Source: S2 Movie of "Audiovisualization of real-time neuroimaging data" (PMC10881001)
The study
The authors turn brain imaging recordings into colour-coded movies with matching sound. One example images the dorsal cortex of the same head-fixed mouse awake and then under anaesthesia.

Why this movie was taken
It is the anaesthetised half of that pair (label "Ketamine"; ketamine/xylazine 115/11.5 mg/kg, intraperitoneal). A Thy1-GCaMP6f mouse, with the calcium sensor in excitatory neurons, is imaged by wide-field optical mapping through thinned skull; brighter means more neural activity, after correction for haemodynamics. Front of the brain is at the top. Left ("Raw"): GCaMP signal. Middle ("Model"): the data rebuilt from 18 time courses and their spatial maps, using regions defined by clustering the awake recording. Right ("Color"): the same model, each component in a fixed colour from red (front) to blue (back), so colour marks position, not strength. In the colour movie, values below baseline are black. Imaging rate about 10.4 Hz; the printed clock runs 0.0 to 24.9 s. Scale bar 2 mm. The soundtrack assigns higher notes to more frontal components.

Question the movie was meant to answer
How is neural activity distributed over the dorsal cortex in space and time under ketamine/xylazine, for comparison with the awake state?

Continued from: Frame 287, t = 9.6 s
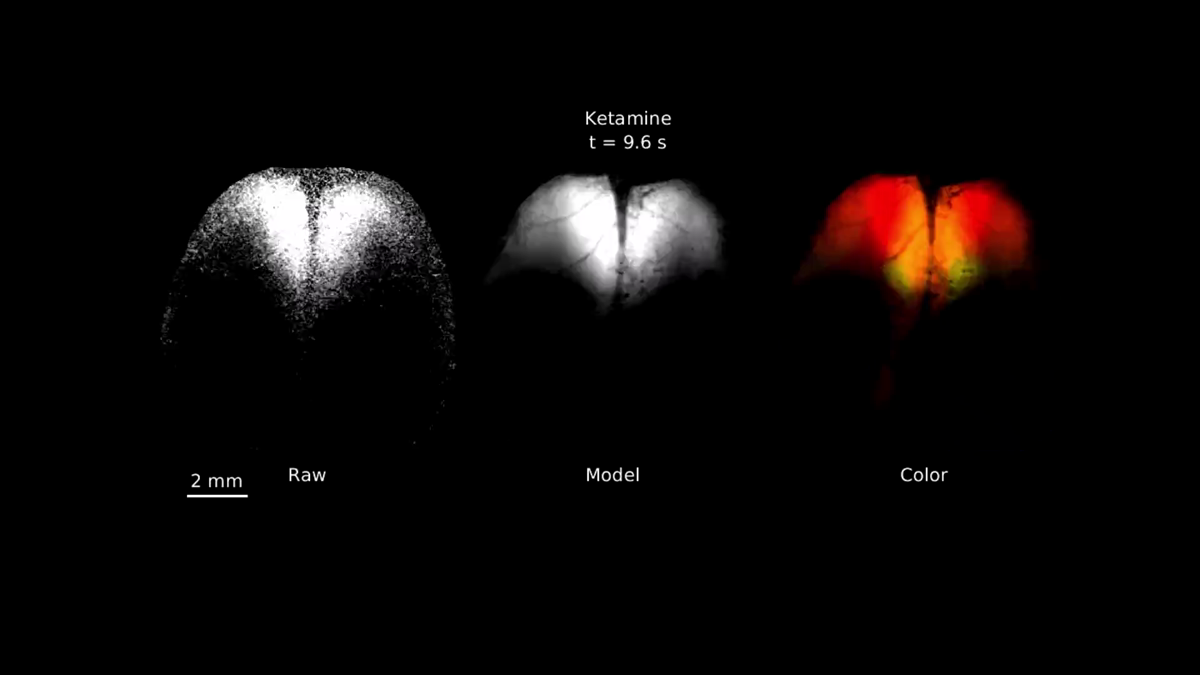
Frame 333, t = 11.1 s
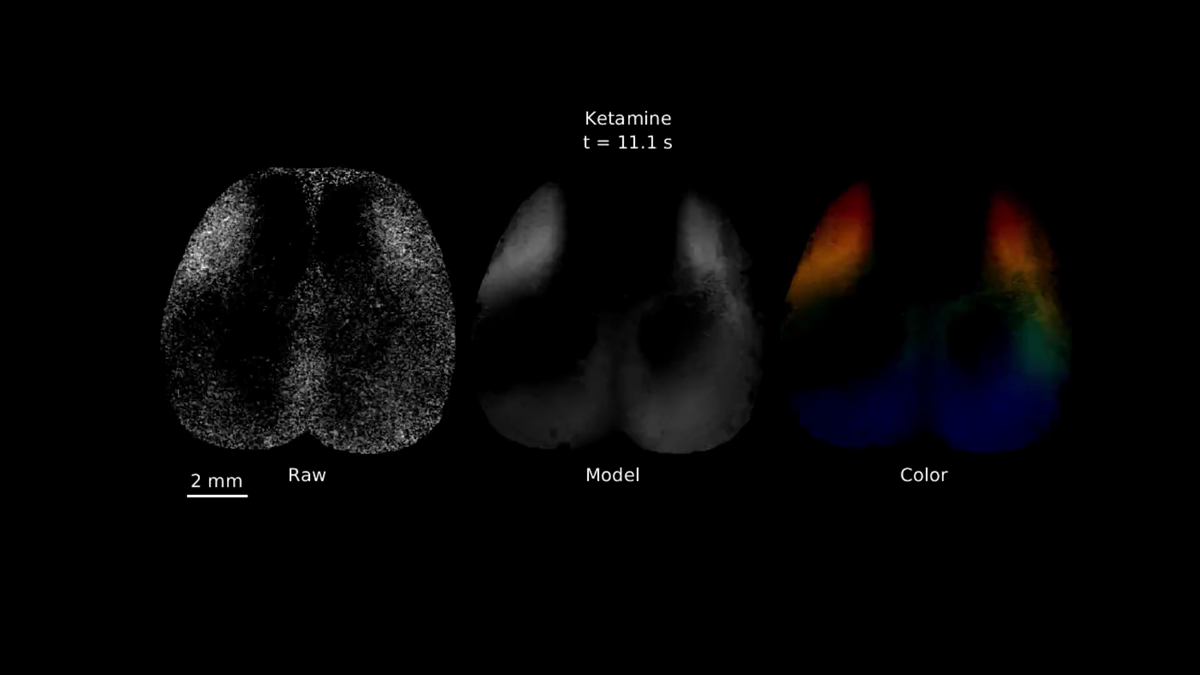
The cortex has run three front-to-back Up states, the last two with the posterior midline as their leading corridor. The frontal activity of 9.6 s had spread over nearly the whole cortex by 9.8 s, strongest at the back, and left weak anterolateral and posterior remnants at 9.9 s. After silence at 10.0 s, frontomedial cortex ignited alone at 10.2 s, activity ran strongly along the midline to retrosplenial cortex at 10.3 s, and only visual and retrosplenial cortex remained at 10.4 s. Near-silence at 10.6 s gave way to a faint medial frontal wedge at 10.7 s. By 10.8 s frontomedial neurons of both hemispheres were intensely active, as was a retrosplenial strip, while lateral somatosensory areas were weaker and visual cortex mostly lagged. By 11.0 s visual and parietal cortex were strongest and medial frontal cortex was fading. Direct frontal–retrosplenial connections probably explain the midline's head start, though thalamic drive could too.

Now activity has collapsed nearly everywhere, leaving weak posterior signal and a brighter patch in presumed anterolateral sensorimotor cortex on each side, much as at 9.9 s. Shutdown thus also runs from medial to lateral within the front of the brain, as the lateral remnant at 2.0 s hinted; later recruitment or weaker inhibition could prolong activity there. Posterior peaks about 0.6 s apart again fit about 1.7 Hz.

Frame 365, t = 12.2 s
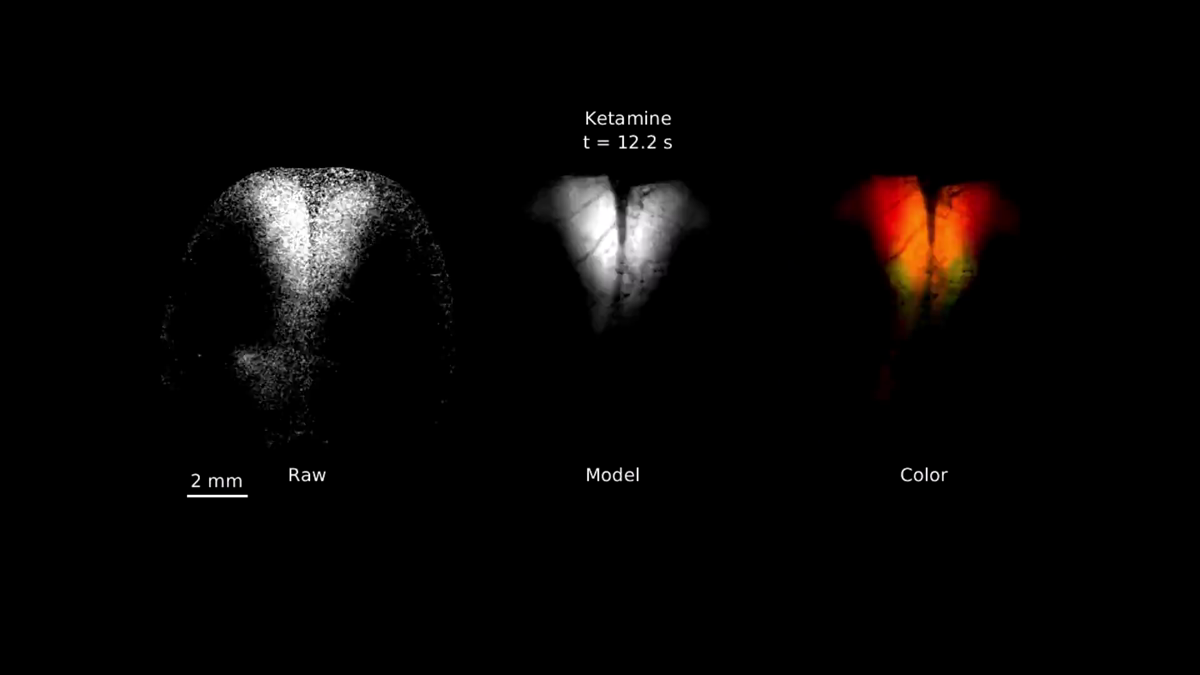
The cortex has completed another front-to-back Up state, gone silent and begun the next one in medial frontal cortex. The anterolateral remnants of 11.1 s were gone by 11.2 s, and medial frontal cortex reignited weakly at 11.4 s. At 11.5 s frontal and retrosplenial neurons of both hemispheres were intensely active, while somatosensory–parietal and lateral visual areas were weaker. By 11.6 s frontal activity had fallen as visual cortex brightened, again showing late posterior recruitment along a midline-led route. Near-silence from 11.8 to 12.0 s suggests that the whole network shared a refractory period.

At 12.2 s frontomedial cortex reignites, with a weaker posteromedial patch in one hemisphere and little activity between that patch and lateral cortex. Direct frontal–retrosplenial projections probably recruit this patch, though independent thalamic drive could too. The model does not really detect it: the faint trace there belongs to a frontal component and appeared equally at 9.6 s, when that cortex was silent. That component's awake-defined map therefore probably includes some posterior coupling. Frontal activations at 10.8, 11.4 and 12.2 s indicate about 1.4 Hz, slightly slower than before, though sampling limits precision.

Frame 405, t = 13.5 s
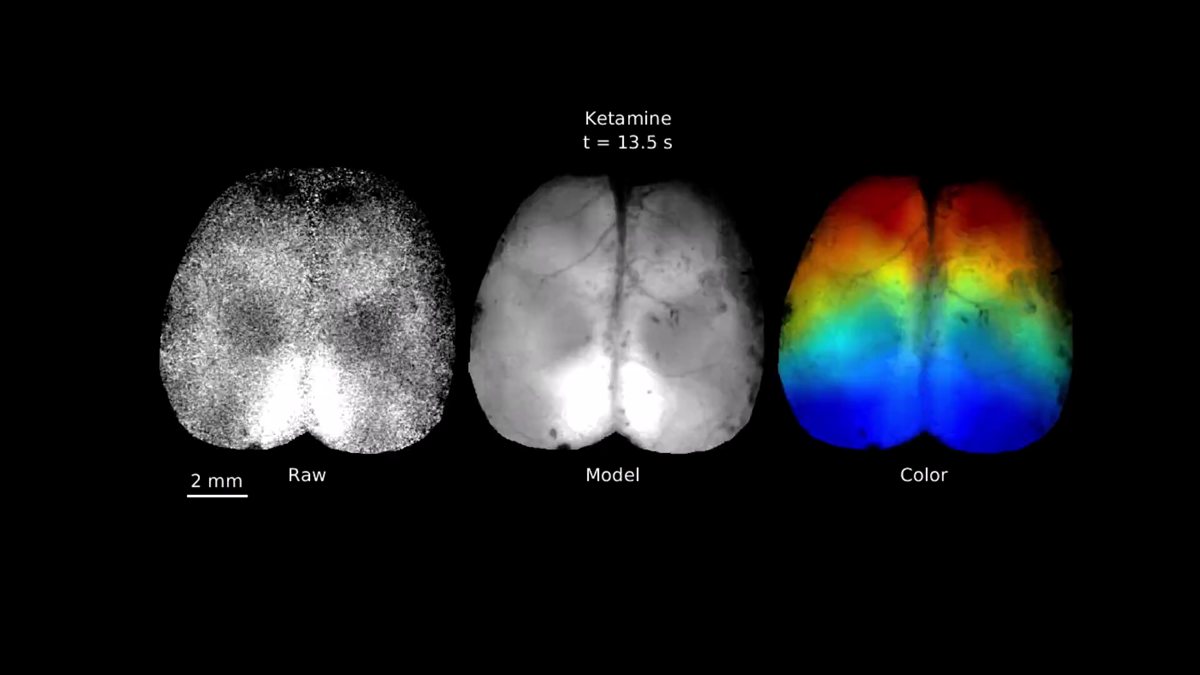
The cortex has run two intense front-to-back waves and is now leaving a third, nearly global Up state. The activity of 12.2 s covered nearly the whole cortex by 12.3 s, strongest at the back, shrank to retrosplenial and visual cortex at 12.4 s and gave way to silence at 12.6–12.7 s. At 12.8 s frontomedial neurons fired strongly with a weaker retrosplenial strip. By 13.0 s most frontal cortex was silent while somatosensory, parietal and visual areas were intensely active in both hemispheres. Activity at 13.1 s lingered mainly in paired somatosensory–parietal patches, and at 13.2 s frontal cortex reignited, mostly away from the midline, as the back fell silent.

By 13.4 s excitatory neurons were active almost everywhere, least so in territory near those late patches. These areas remain relative gaps now, while retrosplenial cortex is strongest. Neurons active late could be refractory in the next cycle, through potassium currents and synaptic depression. Gaps in much the same territory at 1.9 and 4.1 s did not follow such patches, however, so weaker frontal input explains them as well. Frontal cortex restarting only about 0.1 s after the late patches corrects my idea of one shared refractory period: recovery is at least partly regional.

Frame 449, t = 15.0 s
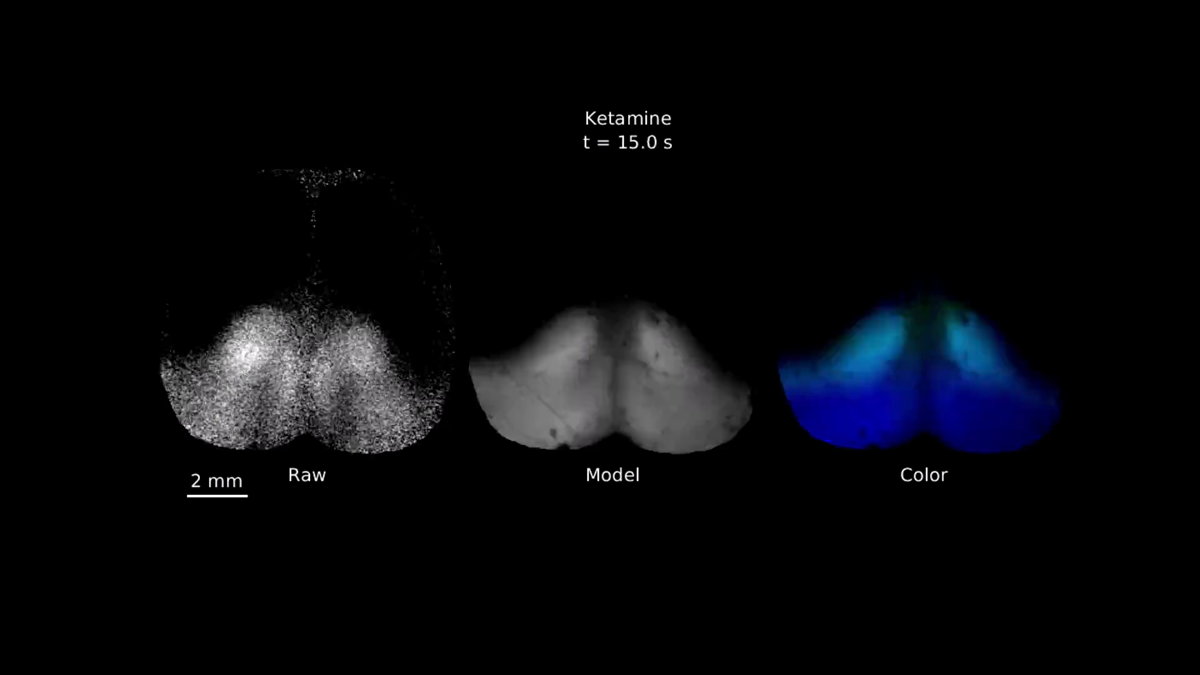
The cortex has run two medially started Up states and an anterolateral one, and now retains only a fading posterior remnant. After silence at 13.6 s, medial frontal cortex reignited at 13.8 s with weak, patchy posterior activity, and by 13.9 s visual and retrosplenial cortex were strongest. Following near-silence at 14.0–14.2 s, activity ran from frontomedial to retrosplenial cortex at 14.3 s. At 14.4 s visual, retrosplenial and parietal neurons were intensely active while lateral frontal cortex was quiet. By 14.6 s this reversed: the back was almost silent and paired anterolateral sensorimotor patches had ignited. Activity filled frontal cortex by 14.7 s, reaching farther back laterally than at the midline, then nearly the whole dorsal cortex by 14.8 s.

The route therefore varies: the retrosplenial midline led at 14.3 s but lagged 0.4 s later, perhaps because its neurons, just strongly active, were refractory; a lateral thalamic or sensorimotor source is also possible. Parietal cortex recovered strong activity within 0.4 s, so any refractoriness is brief or can be overridden by strong drive.

Frontal cortex is now silent, with parietal patches outlasting the rest.

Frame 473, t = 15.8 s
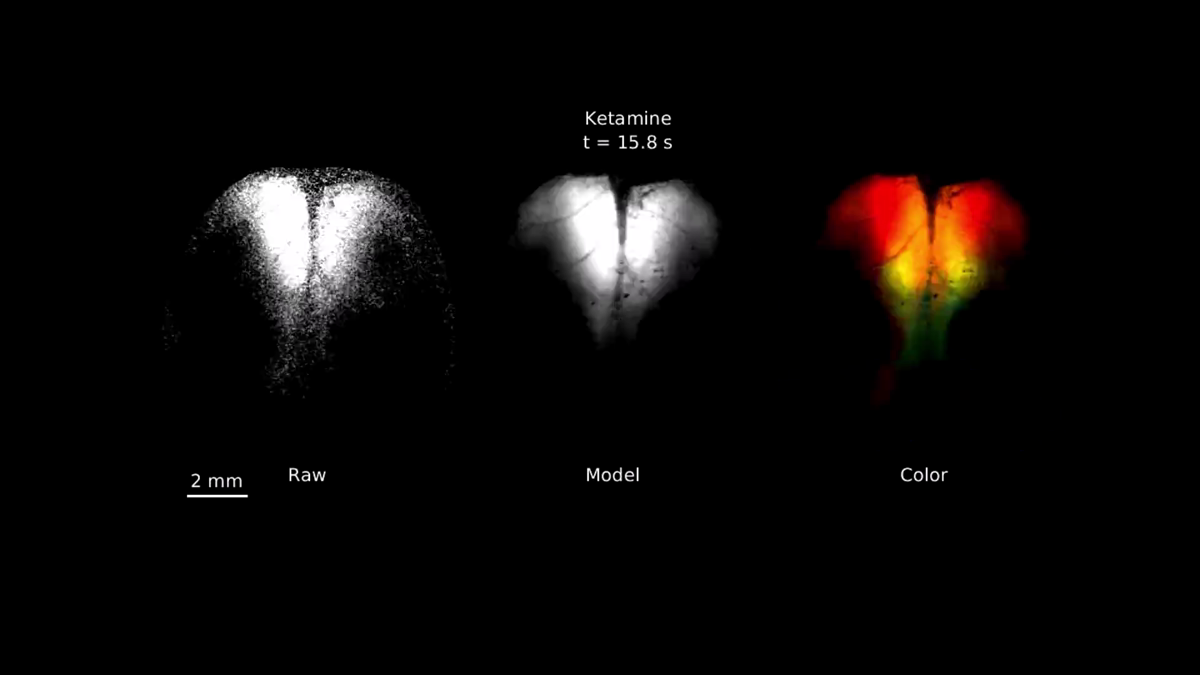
The cortex has run another front-to-back Up state and is now launching the next, both from medial frontal cortex. After the posterior remnant at 15.0 s, frontomedial neurons of both hemispheres were active by 15.2 s while the back was silent. By 15.4 s nearly the whole dorsal cortex was active, most intensely in visual, retrosplenial and parietal areas and least in lateral sensorimotor cortex. Collapse took about 0.1 s, leaving only faint visual and retrosplenial activity.

The anterolateral onset at 14.6 s was thus not a lasting switch; the leading site varies between cycles. Parietal neurons active last at 15.0 s fired strongly 0.4 s later, so late activity in one cycle does not by itself make an area weak in the next.

Now, after silence at 15.6 s, frontomedial cortex is intensely active, with a weak retrosplenial strip that probably reflects direct frontal projections or shared thalamic drive. Frontal activations 0.6 s apart again fit about 1.7 Hz.

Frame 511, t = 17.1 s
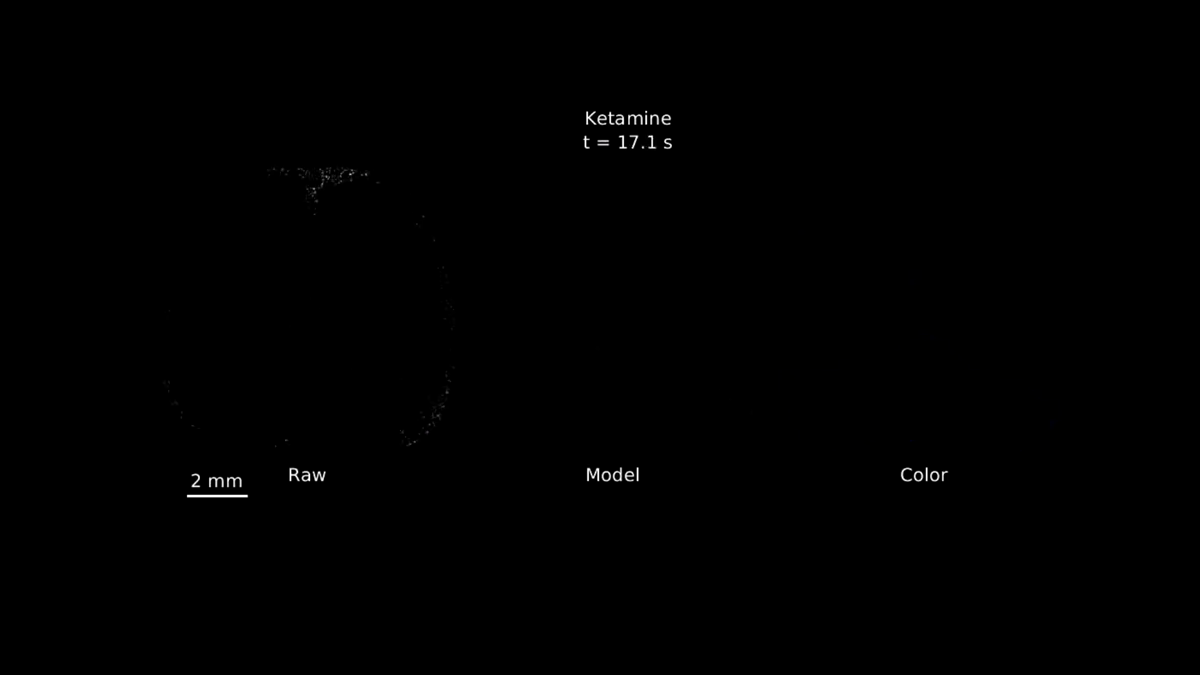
The cortex has finished a medial wave, run a strong anterolateral one and then another along the midline, and has dropped into a collective Down state. By 15.9 s the frontomedial activity had passed to an intensely active back, and at 16.0 s retrosplenial cortex stayed brightest among weaker lateral and visual signals. At 16.2 s anterolateral sensorimotor cortex fired intensely on both sides while the back was silent; nearly everything except visual cortex was active by 16.3 s, and at 16.4 s visual cortex was intensely active with a silent medial front. After near-silence at 16.6 s, a faint wedge appeared in medial frontal cortex at 16.7 s. By 16.8 s frontomedial neurons were strongly active with a weaker retrosplenial strip, nearly repeating 15.8 s, and by 17.0 s activity had shifted to visual and retrosplenial cortex.

The lateral start again came early, 0.4 s after the medial one, in cortex the medial wave had recruited weakly. The wedge, like those at 2.4 and 10.7 s, probably marks a small frontal pool recovering first, before averaging over broader regions lets the model detect it. The sparse frontal rim speckle now resembles that at 16.6 s and is more likely noise. Lateral somatosensory cortex, active at 16.4 s, stayed quiet at 17.0 s, favouring frontal–retrosplenial–visual pathways or shared thalamic drive over a uniform local wave.

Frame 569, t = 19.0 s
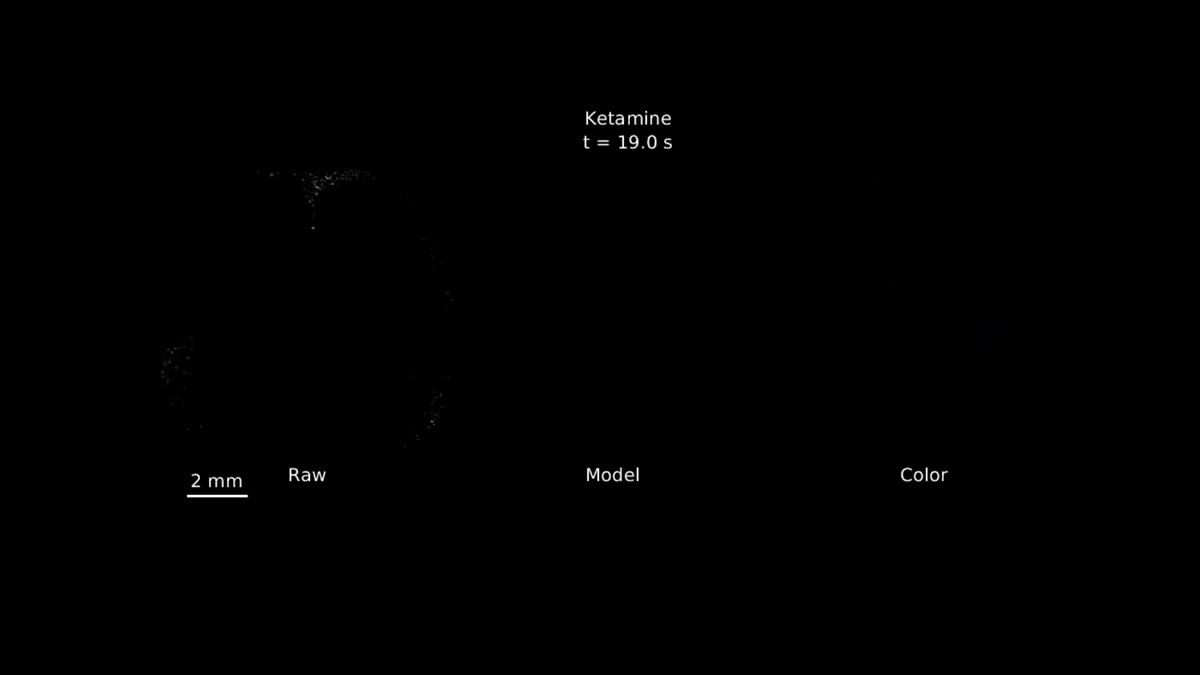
The cortex has run four Up states of quite different shape and is again in a Down state. At 17.2 s lateral frontal and somatosensory cortex fired, more strongly in one hemisphere and with small patches at the posterolateral edges, and activity was nearly global by 17.4 s. At 17.8 s frontomedial cortex was active together with separate visual–parietal patches, stronger on the same side, and quiet cortex between; only posteromedial and visual cortex remained at 17.9 s. At 18.3–18.4 s excitatory neurons were active almost everywhere, most intensely at the back, before collapse by 18.6 s. At 18.7 s a faint patch appeared at the posterolateral edge of that same hemisphere, absent from the model. By 18.8 s frontomedial cortex and a parietal–visual belt were active on both sides, stronger posteriorly in the hemisphere with the patch, while posterior retrosplenial and anterolateral cortex stayed silent.

The retrosplenial midline is therefore not an obligatory corridor. Posteromedial neurons, strongly active 0.4 s earlier, were perhaps still refractory, while posterolateral neurons responded; silent anterolateral cortex, only weakly active at 18.4 s, shows that weaker input must matter too. The recurring edge patch and the split pattern at 17.8 s suggest a posterolateral source, although frontal onsets between samples are possible. At 19.0 s faint lateral signal persists on that side, perhaps late local firing, though edge noise could contribute.

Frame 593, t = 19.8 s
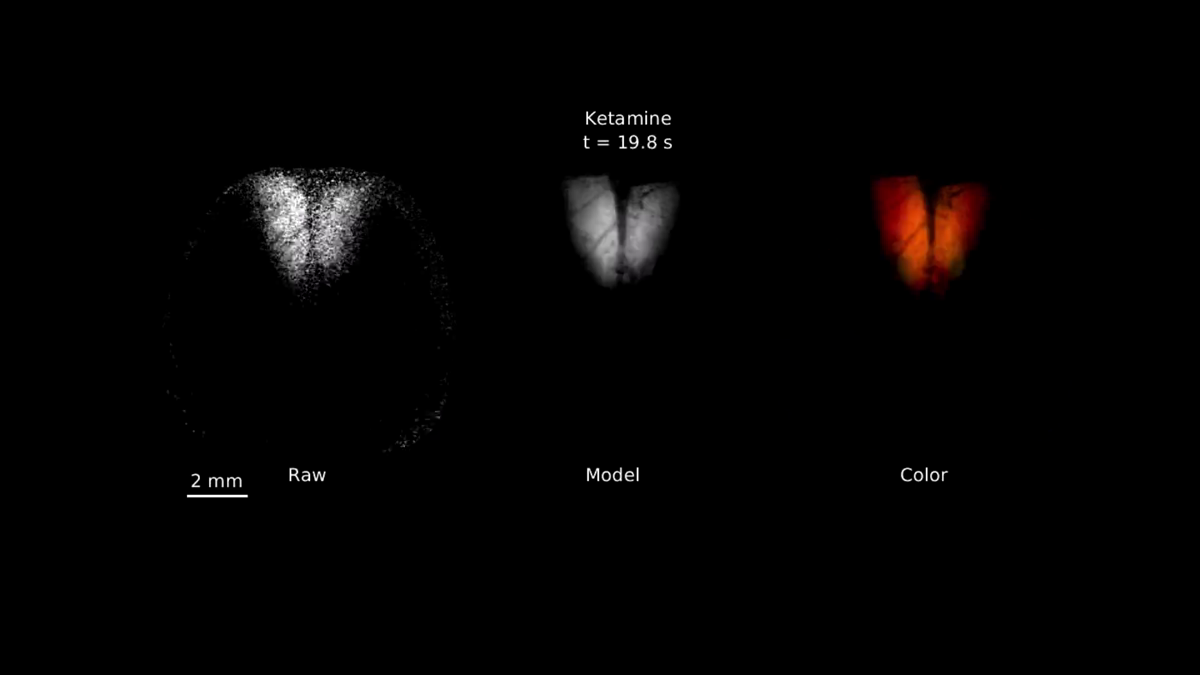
The cortex has returned to its common front-first pattern, completing one Up state and starting the next in frontomedial cortex. At 19.2 s a faint medial frontal wedge appeared while the rest was silent, and by 19.4 s most of the dorsal cortex was active, most intensely in posteromedial visual and adjoining retrosplenial territory. The wedge, below the model's detection as at 16.7 s, again supports a small frontal pool recovering first. The lateral signal of 19.0 s faded without seeding this wave.

Posterior retrosplenial neurons, silent at 18.8 s, responded strongly 0.6 s later, consistent with a brief refractory period. Anterolateral cortex stayed weak despite its silence at 18.8 s, so weak excitatory drive or local inhibition explains its gap better than fatigue.

Collapse by 19.5 s was nearly simultaneous front to back. Frontomedial neurons of both hemispheres are now strongly active while the back remains silent; frontal onsets about 0.6 s apart again fit 1.7 Hz.

